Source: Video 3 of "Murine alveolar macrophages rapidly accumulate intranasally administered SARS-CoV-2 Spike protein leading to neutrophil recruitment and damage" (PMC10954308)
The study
The authors give mice fluorescently labelled recombinant SARS-CoV-2 Spike protein by several routes, then use imaging and flow cytometry to ask where it goes, which cells take it up and how immune cells respond.

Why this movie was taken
It covers the intravenous route, in the liver, by confocal intravital microscopy of an anaesthetised mouse (strain for this movie not stated). Spike trimer is green (Alexa Fluor 488), neutrophils are red (Ly6G antibody), and CD31 antibody marks the liver sinusoid vessels (cyan in the caption, grey-white in the frames shown). The caption also lists Kupffer cells in magenta (F4/80), but the on-screen keys shown do not. Antibodies went into the tail vein 30 min before imaging. One image panel with text beside it; 12 µm z-projection, 40× lens, 11.05 s between frames. Three periods after Spike injection: 20 min to 1 h, 1 h 10 to 1 h 15 min, and 1 h 25 to 1 h 46 min. The printed clock (h:min:s) appears to restart for each period, and the field may change. Scale bar 20 µm.

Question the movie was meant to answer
Where is Spike protein found in the liver after injection into the blood, and how do neutrophils in the sinusoids behave over time?

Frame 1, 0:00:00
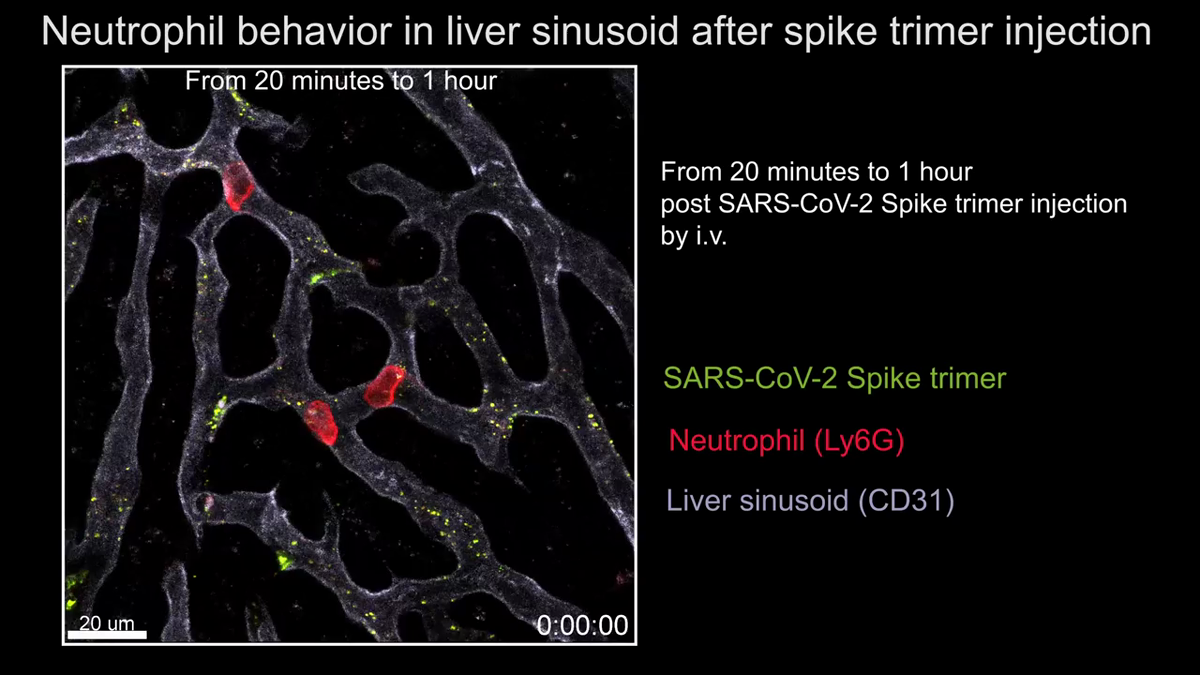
The liver sinusoids are slow-flow capillaries that carry blood between plates of hepatocytes, which are unlabelled here and occupy the dark spaces inside the CD31-outlined mesh. Sinusoidal endothelial cells and Kupffer cells are known to clear proteins and particles from the blood, while neutrophils patrol the same narrow channels and can arrest there. The experiment asks which of these cells holds circulating Spike, and whether neutrophils then stop, crawl or change shape.

About 20 min after injection, much of the visible Spike has already left free circulation: it appears as discrete puncta strung along the sinusoids, with no obvious diffuse haze in the lumen. That pattern suggests binding to the endothelium or uptake into its endosomes. A few larger, brighter clumps hug the vessel margins and may be Kupffer cells, but no F4/80 signal is identifiable to confirm this. Many puncta also carry signal in the Ly6G channel, so co-captured antibody, bleed-through or autofluorescence could contribute.

Three Ly6G-positive neutrophils sit within the sinusoids, compact or slightly elongated and nearly spanning the channel. One has puncta at its edge, but contact cannot yet be told from uptake. A single frame cannot show whether they are arrested or moving, and there is no pre-Spike baseline.

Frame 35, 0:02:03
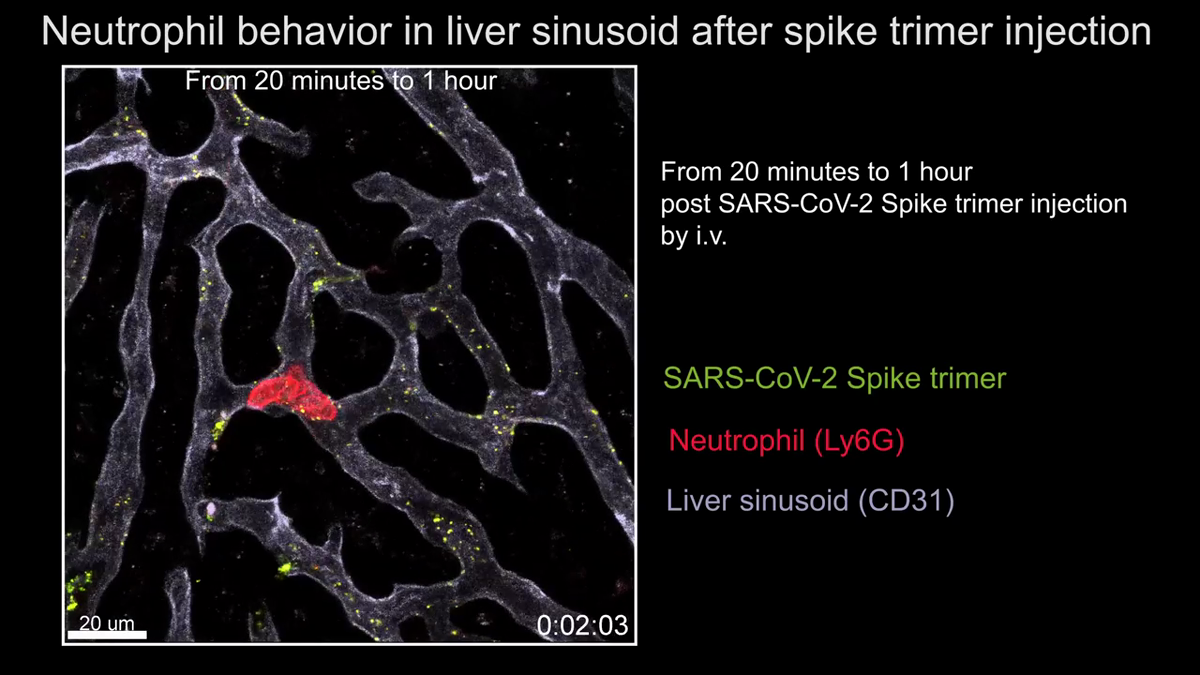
The sinusoidal neutrophils turn out to be motile: within two minutes, one leaves while two gather at a vessel junction. The upstream or downstream direction is unknown. The upper cell holds at its branch point for almost a minute, then jumps about 19 µm along the vessel in a single 11 s step, trailing a thin Ly6G-positive strand, and is gone from view by 0:01:41. The strand is probably a retraction fibre or membrane tether left at an adhesion site. A speed near 100 µm per minute is well above usual neutrophil crawling, so partial release into flow is the likelier explanation.

The central pair first approach each other, then the right-hand cell draws back with a narrow tail. By 0:01:07 it is pressed against its neighbour at the junction, with a faint trail behind it, and by 0:02:03 they form one irregular mass. An overlapping outline at 0:00:56 makes a newcomer possible, so identities and cell number are uncertain. Clustering could reflect attractant signalling or simple crowding.

Most Spike puncta keep their places as neutrophils pass, supporting retention by the sinusoid wall. Neutrophil uptake remains unproven.

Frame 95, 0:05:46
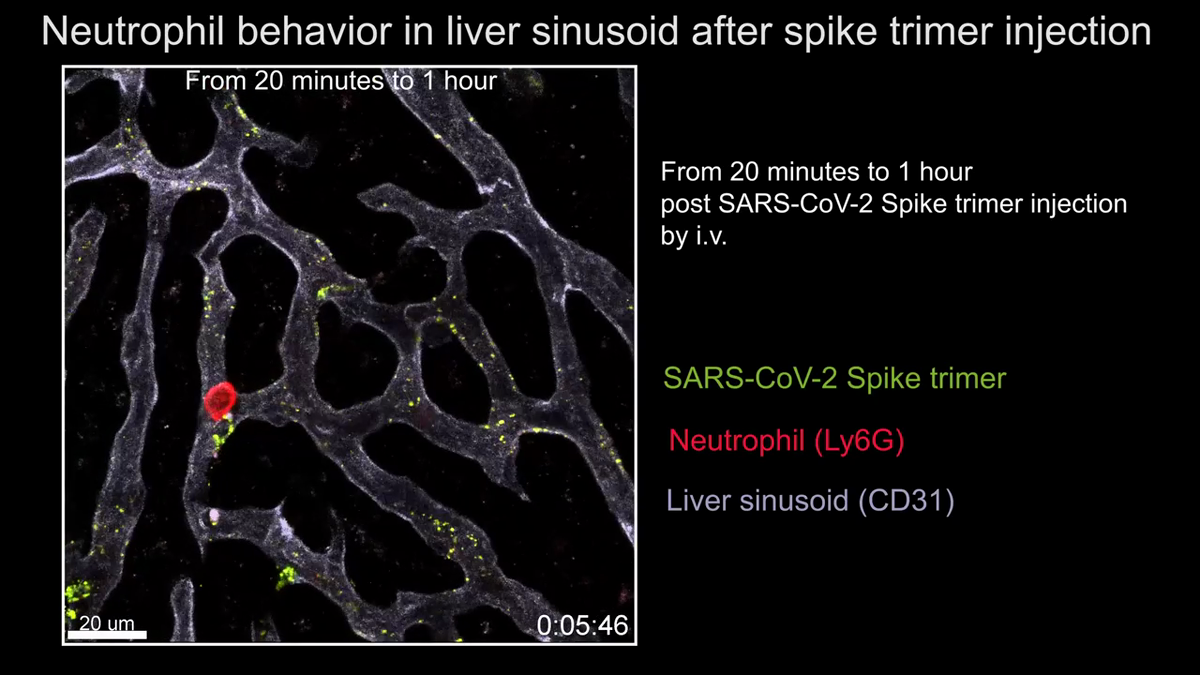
The neutrophil cluster breaks up within 11 s, so it was a brief encounter rather than a growing swarm. One partner is already stretched out in the connecting vessel at 0:02:14 and reaches the upper junction by 0:02:26, roughly 50 µm in about 23 s, far too fast for crawling alone; flow probably carried it. Ly6G signal in the vessel behind it at 0:02:26 may be the same cell caught at two depths, or another following. The upper cell pauses, stretches and is gone by 0:03:10. The other partner moves only about 5 µm per minute, tapering to a tail as it crawls toward the neighbouring sinusoid.

This slower neutrophil stops at the next branch point, beside a Spike-rich clump that was there before it arrived. From about 0:03:55 it stays there, rounding, briefly lengthening along the vessel, then rounding again. This is a switch from crawling to near-arrest, probably through adhesion to the endothelium or to a Kupffer cell holding the Spike; the branch geometry could also trap it.

Spike puncta overlap its lower edge from 0:04:29, but the clump remains outside most of the cell body. This supports close contact; in a z-projection, it does not prove uptake.

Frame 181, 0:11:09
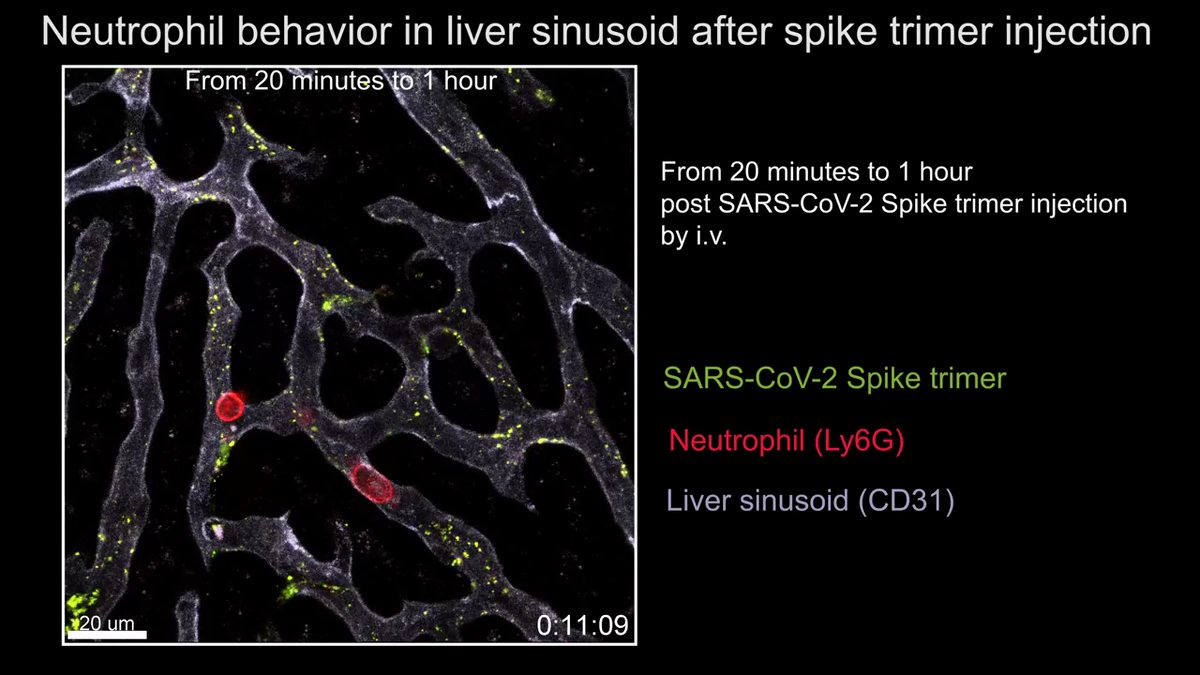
The neutrophil at the branch point stays arrested, now for about seven minutes, while others pass through the same network. It is not inert: it pushes a blunt extension toward the Spike-rich clump at 0:06:42, still tapers that way at 0:07:38, then draws in and rounds up. From 0:09:29 a small Ly6G-lined bud comes and goes at its upper edge, away from the clump. Losing its front and tail suggests that it has lost polarity but remains adherent, although poor flow at the junction could also hold it. The bud could be a membrane bleb from a stressed cell or a probing protrusion.

A small gap now separates the cell from the clump, which stays in place. The clump therefore probably belongs to the vessel wall or a resident macrophage, and the earlier overlap looks more like contact than uptake. Ly6G outlines the neutrophil's surface, with no clear Spike inside.

Other neutrophils transit quickly: one stretches through the right-hand network around 0:06:09, one crosses the upper junction between 0:06:31 and 0:07:27, and an elongated one appears in the diagonal sinusoid at 0:11:09. A faint Ly6G patch at the nearby junction may be the same cell caught moving between z-slices. Arrest is thus local to one cell, and flanking Spike puncta largely persist.

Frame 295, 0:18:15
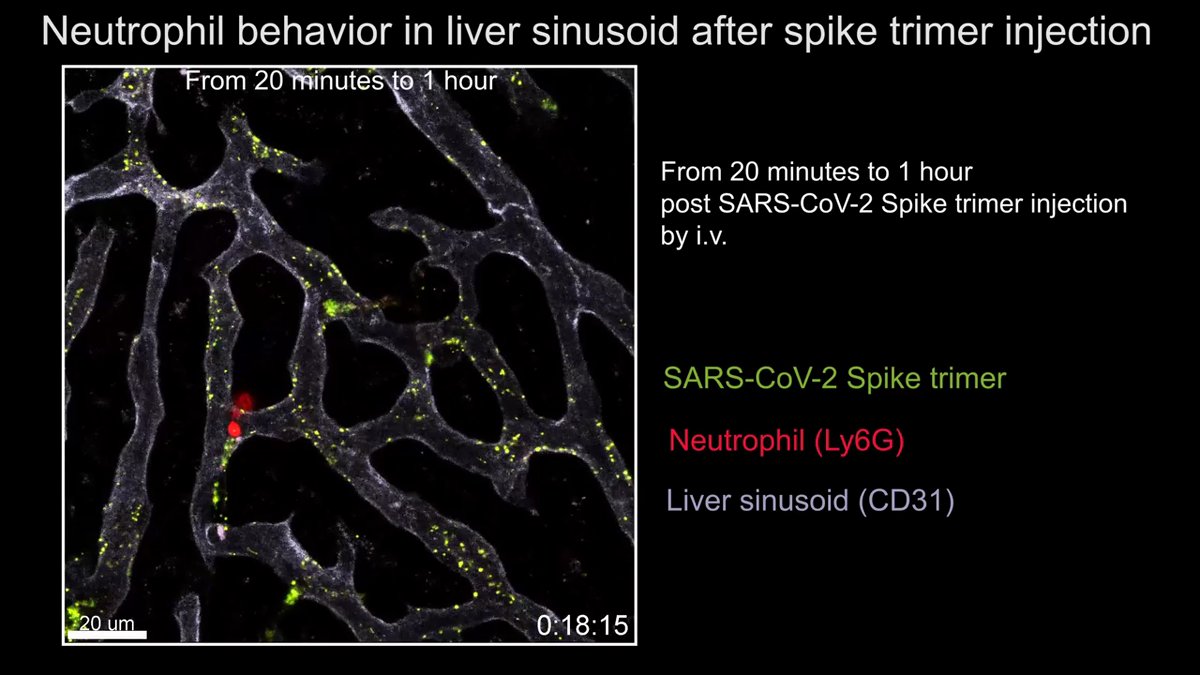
The arrested neutrophil is probably dying or breaking up, because it balloons on one side while the rest of it shrinks. The bud at its upper edge swells into a thin-walled, Ly6G-lined lobe by 0:14:30 that lies outside the CD31 outline. Meanwhile the rounded body loses its ring-like outline and condenses, from about 7.7 µm across at 0:11:09 to about 4 µm by 0:18:15, and separates from the lobe after 0:16:34. The lobe flickers between a sharp ring and a dimmer patch, ending dim and about 5 µm across, so it is partly slipping out of the imaged depth.

Membrane blebbing with cell shrinkage would fit. The lobe's position also allows an attempt to squeeze through the endothelium, and loss of parts from the imaged depth could mimic shrinkage. No DNA or death marker separates these.

The remnant again meets the Spike-rich deposit, now strung along the lower wall, possibly a macrophage changing shape. Other neutrophils pass through intact, some covering about 80 µm from the right-hand sinusoids to the upper junction in 22 s (0:13:23-0:13:45 and 0:14:52-0:15:15) before pausing there. Such jumps imply transport by flow between adhesive stops. Spike exposure alone therefore does not explain this cell's fate.

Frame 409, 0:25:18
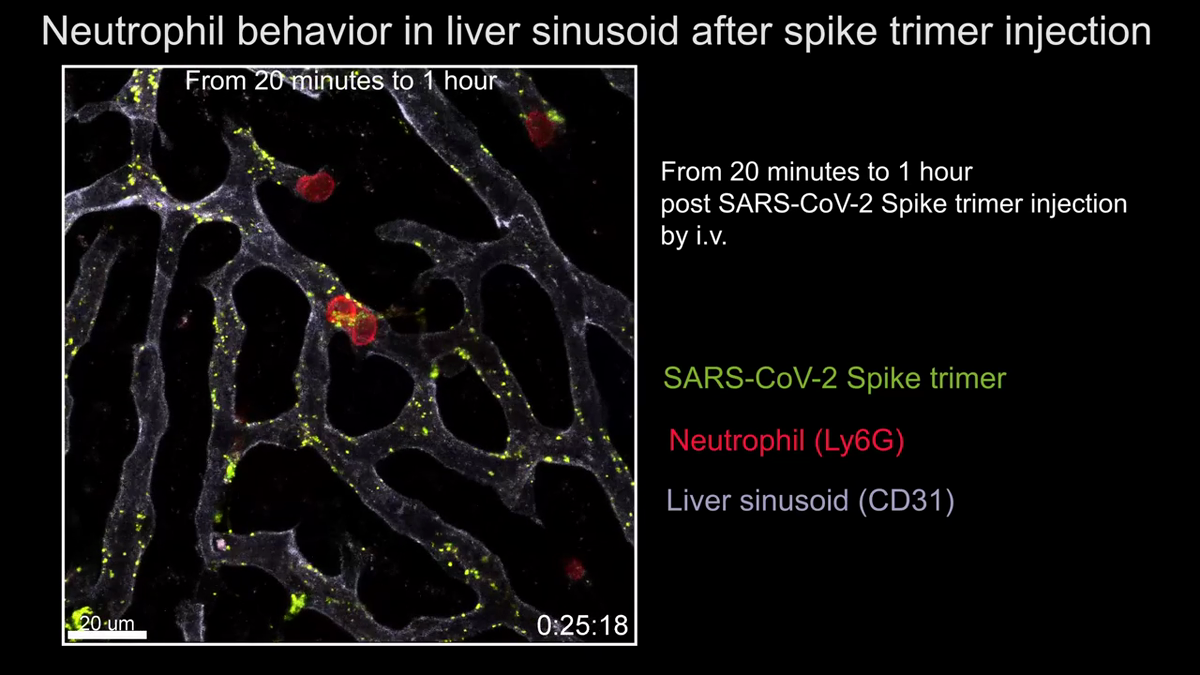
Neutrophils now stop at a second Spike-rich deposit, so the earlier arrest looks less like an accident of one branch point. From 0:21:23 a cell brightens in place beside the central deposit, which was there before it, as if rising into the imaged depth, and it holds there for over three minutes. A second neutrophil stands at the right-hand junction until 0:23:15, then streaks about 57 µm and is pressed against the first by 0:23:37. That speed implies transport by flow followed by capture. At 0:25:18 the two rounded cells sit together over the deposit. A Kupffer cell holding Spike could be the adhesive or signalling partner, though without F4/80 this is a guess. Spike signal falls inside the upper cell's Ly6G outline, which could be uptake or overlap in depth.

Another neutrophil reaches a deposit at the upper right by 0:24:33. However, one has been halted at the end of a side branch since about 0:22:41 without a large deposit, so stopping is not exclusive to deposits.

The earlier neutrophil's two remnants shrink further, then both drop out abruptly at 0:23:37. Each flashes back briefly before being lost by 0:25:18, while the neighbouring deposit remains. This fits disintegration and clearance, but the flashes make loss from the imaged depth a serious alternative.

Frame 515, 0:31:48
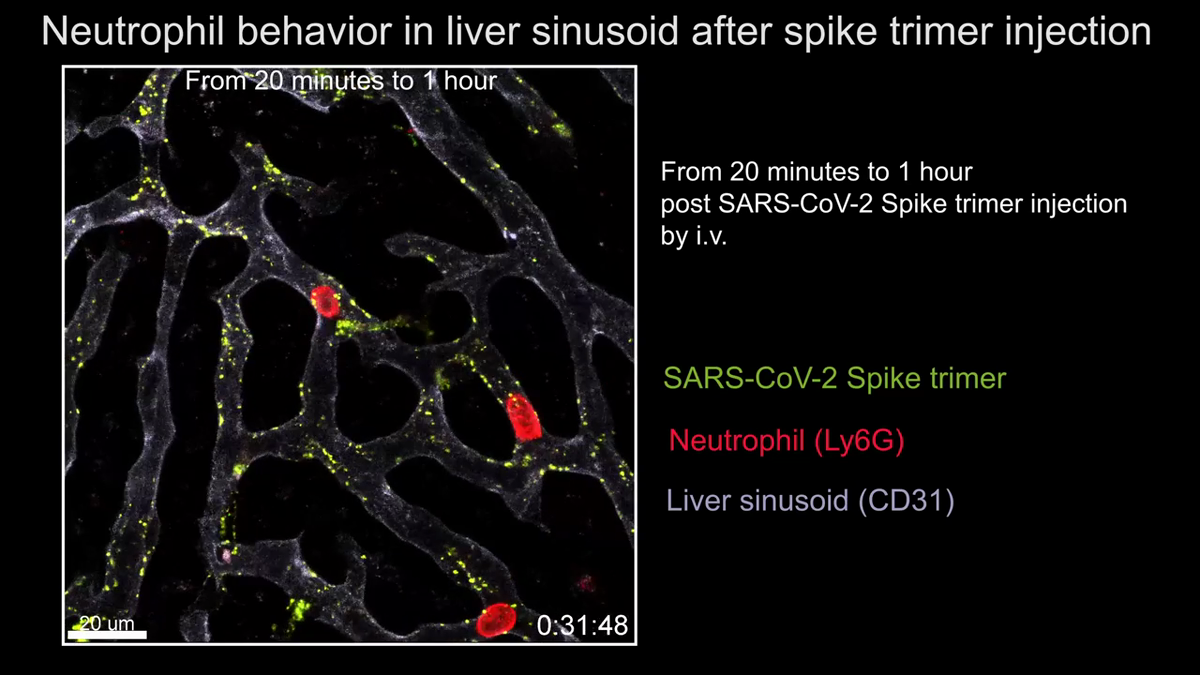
The pair at the central deposit separates, showing that these stops are reversible. At 0:25:40 only one cell remains there and a neutrophil appears about 30 µm away at the upper junction, 11 s after the pair was last together; it is probably the released partner. It creeps on at about 12 µm per minute and leaves through the upper branch after 0:26:46. The cell left behind slides beneath the Spike-rich material, dimming by 0:27:20, and re-emerges beside it by 0:28:04. It then stays rounded against the deposit, with brief tails, to 0:31:48. Most Spike stays behind in the deposit, now drawn into a strand, so the signal I noted inside the upper cell was more likely overlap than substantial uptake. A Kupffer cell extending a process could explain the strand.

The neutrophil at the upper-right deposit fades by 0:25:51. By contrast, two cells without a large deposit hold longer: the one at the side branch's end until about 0:28:04, and one in the right-hand sinusoid from 0:26:13 to 0:31:03. The latter lengthens to fit the channel and narrows at its middle, then backs out; a cell at the foot of the diagonal sinusoid at 0:31:25 is probably the same one. This weakens the link between deposits and stopping: narrow vessels or endothelial adhesion probably also contribute.

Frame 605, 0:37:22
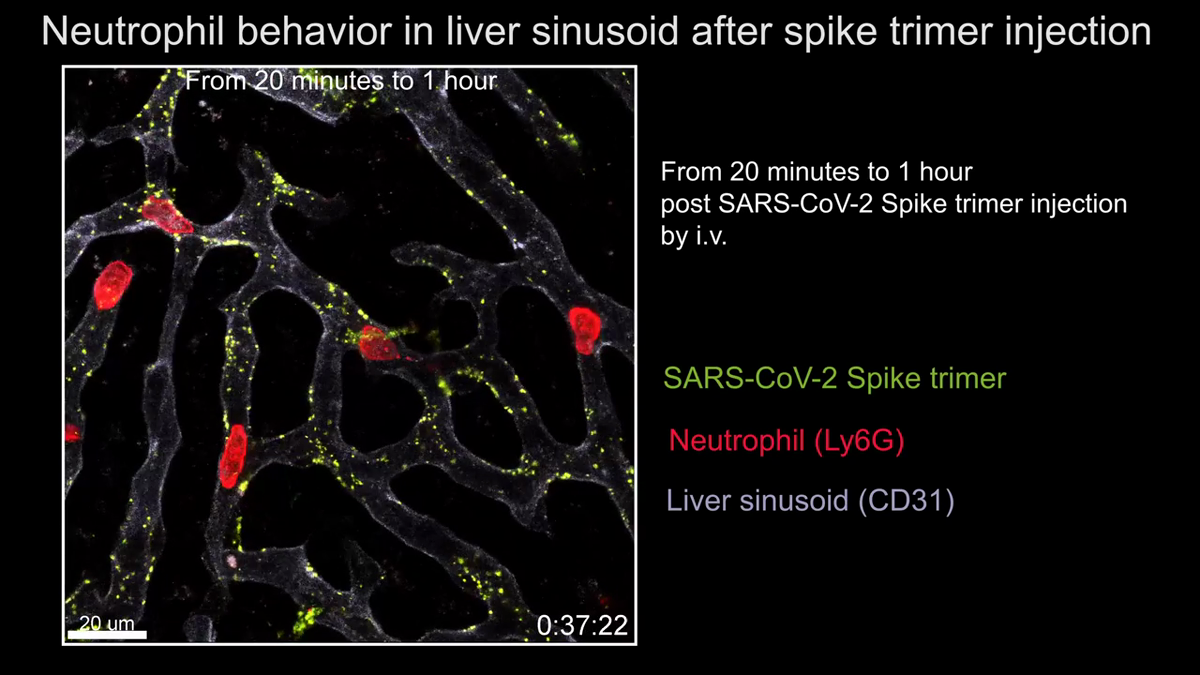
Neutrophils keep stopping at the same Spike-rich sites in turn, while most headings in view are toward the upper left. The cell from the right-hand diagonal sinusoid covers about 20 µm in the first 44 s, slows to about 8 µm per minute, then to about 3 µm per minute once it meets the central deposit. It narrows into a tail and leaves Ly6G-positive specks behind, probably retraction fibres or shed membrane, which favours adhesive crawling over drifting with flow. By 0:37:22 it lies dim and flattened under the deposit, perhaps partly out of focus. The previous occupant left at 0:33:17, jumping 13 µm in 11 s before crawling to the upper-left junction.

Another neutrophil reaches the branch point of the first arrest by 0:34:46, turns into the left-hand vessel and lies along that same Spike-rich deposit from 0:35:42, elongated and still moving slightly. One more climbs the connecting vessel, passes the central deposit at 0:35:20 and is gone 11 s later, so capture is not obligatory. Puncta overlap several cells, which could be carrying Spike or crossing wall-bound puncta.

Five whole neutrophils are now in view, up from three, but steady turnover makes this weak evidence of recruitment. The common heading could reflect blood-flow direction or an attractant.

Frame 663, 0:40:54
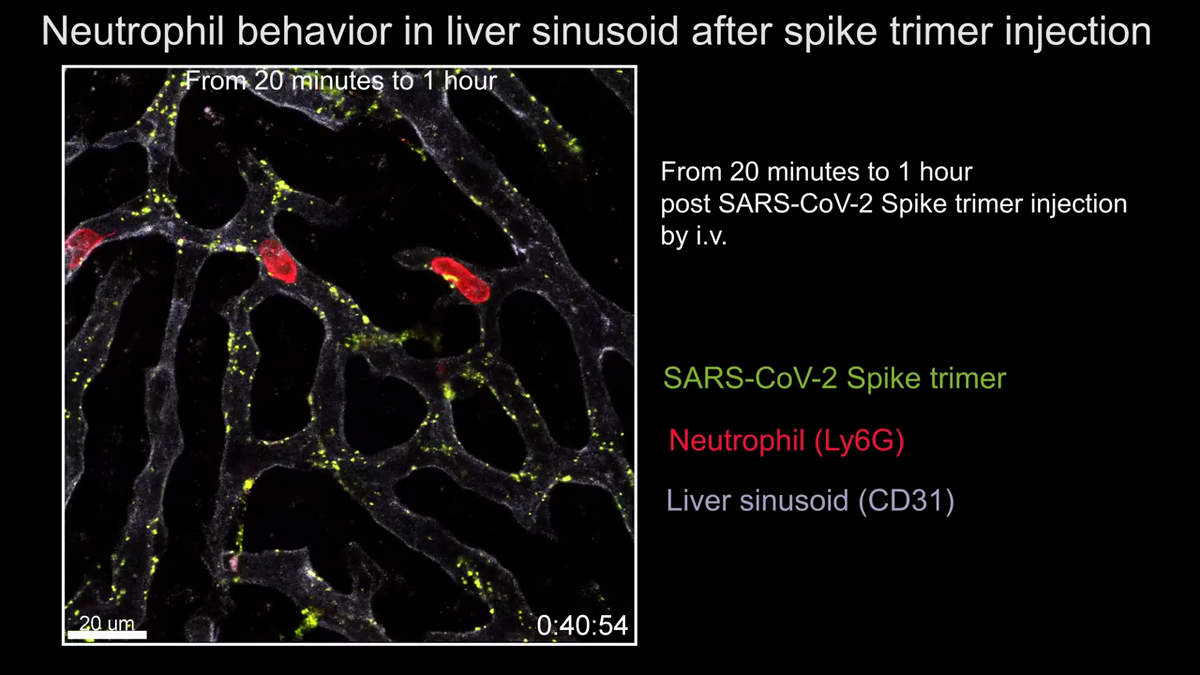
Neutrophils now pause, meet and take different routes, a mixture of adhesive crawling and rapid jumps. By 0:37:33 the cell has left the central deposit and stands about 30 µm away at the upper junction. Another rises through the connecting vessel in the same frame, and by 0:37:44 two touching cells fill the junction. By 0:38:29 a bright Ly6G line marks their abutting membranes. One reaches into the upper side branch at 0:39:03 and has left through it by 0:39:37; the other elongates and edges about 12 µm back toward the deposit. Contact could redirect them, or the junction may simply crowd them.

A third neutrophil, the one that had crawled to the upper-left junction, moves out along the left-hand vessel, steps back about 7 µm by 0:39:48, then exits. Such reversals favour active crawling over passive drift. The cell beside the first deposit slides away up its vessel and is gone by 0:38:18.

Another neutrophil, of unseen origin, stops at the mouth of a side branch from 0:38:29 and elongates into it for over two minutes. Bright Spike lies within its outline, but puncta were already there, so uptake remains unproven. Both deposits persist without their neutrophils. Only three neutrophils remain, weakening the hint of recruitment from the previous count.

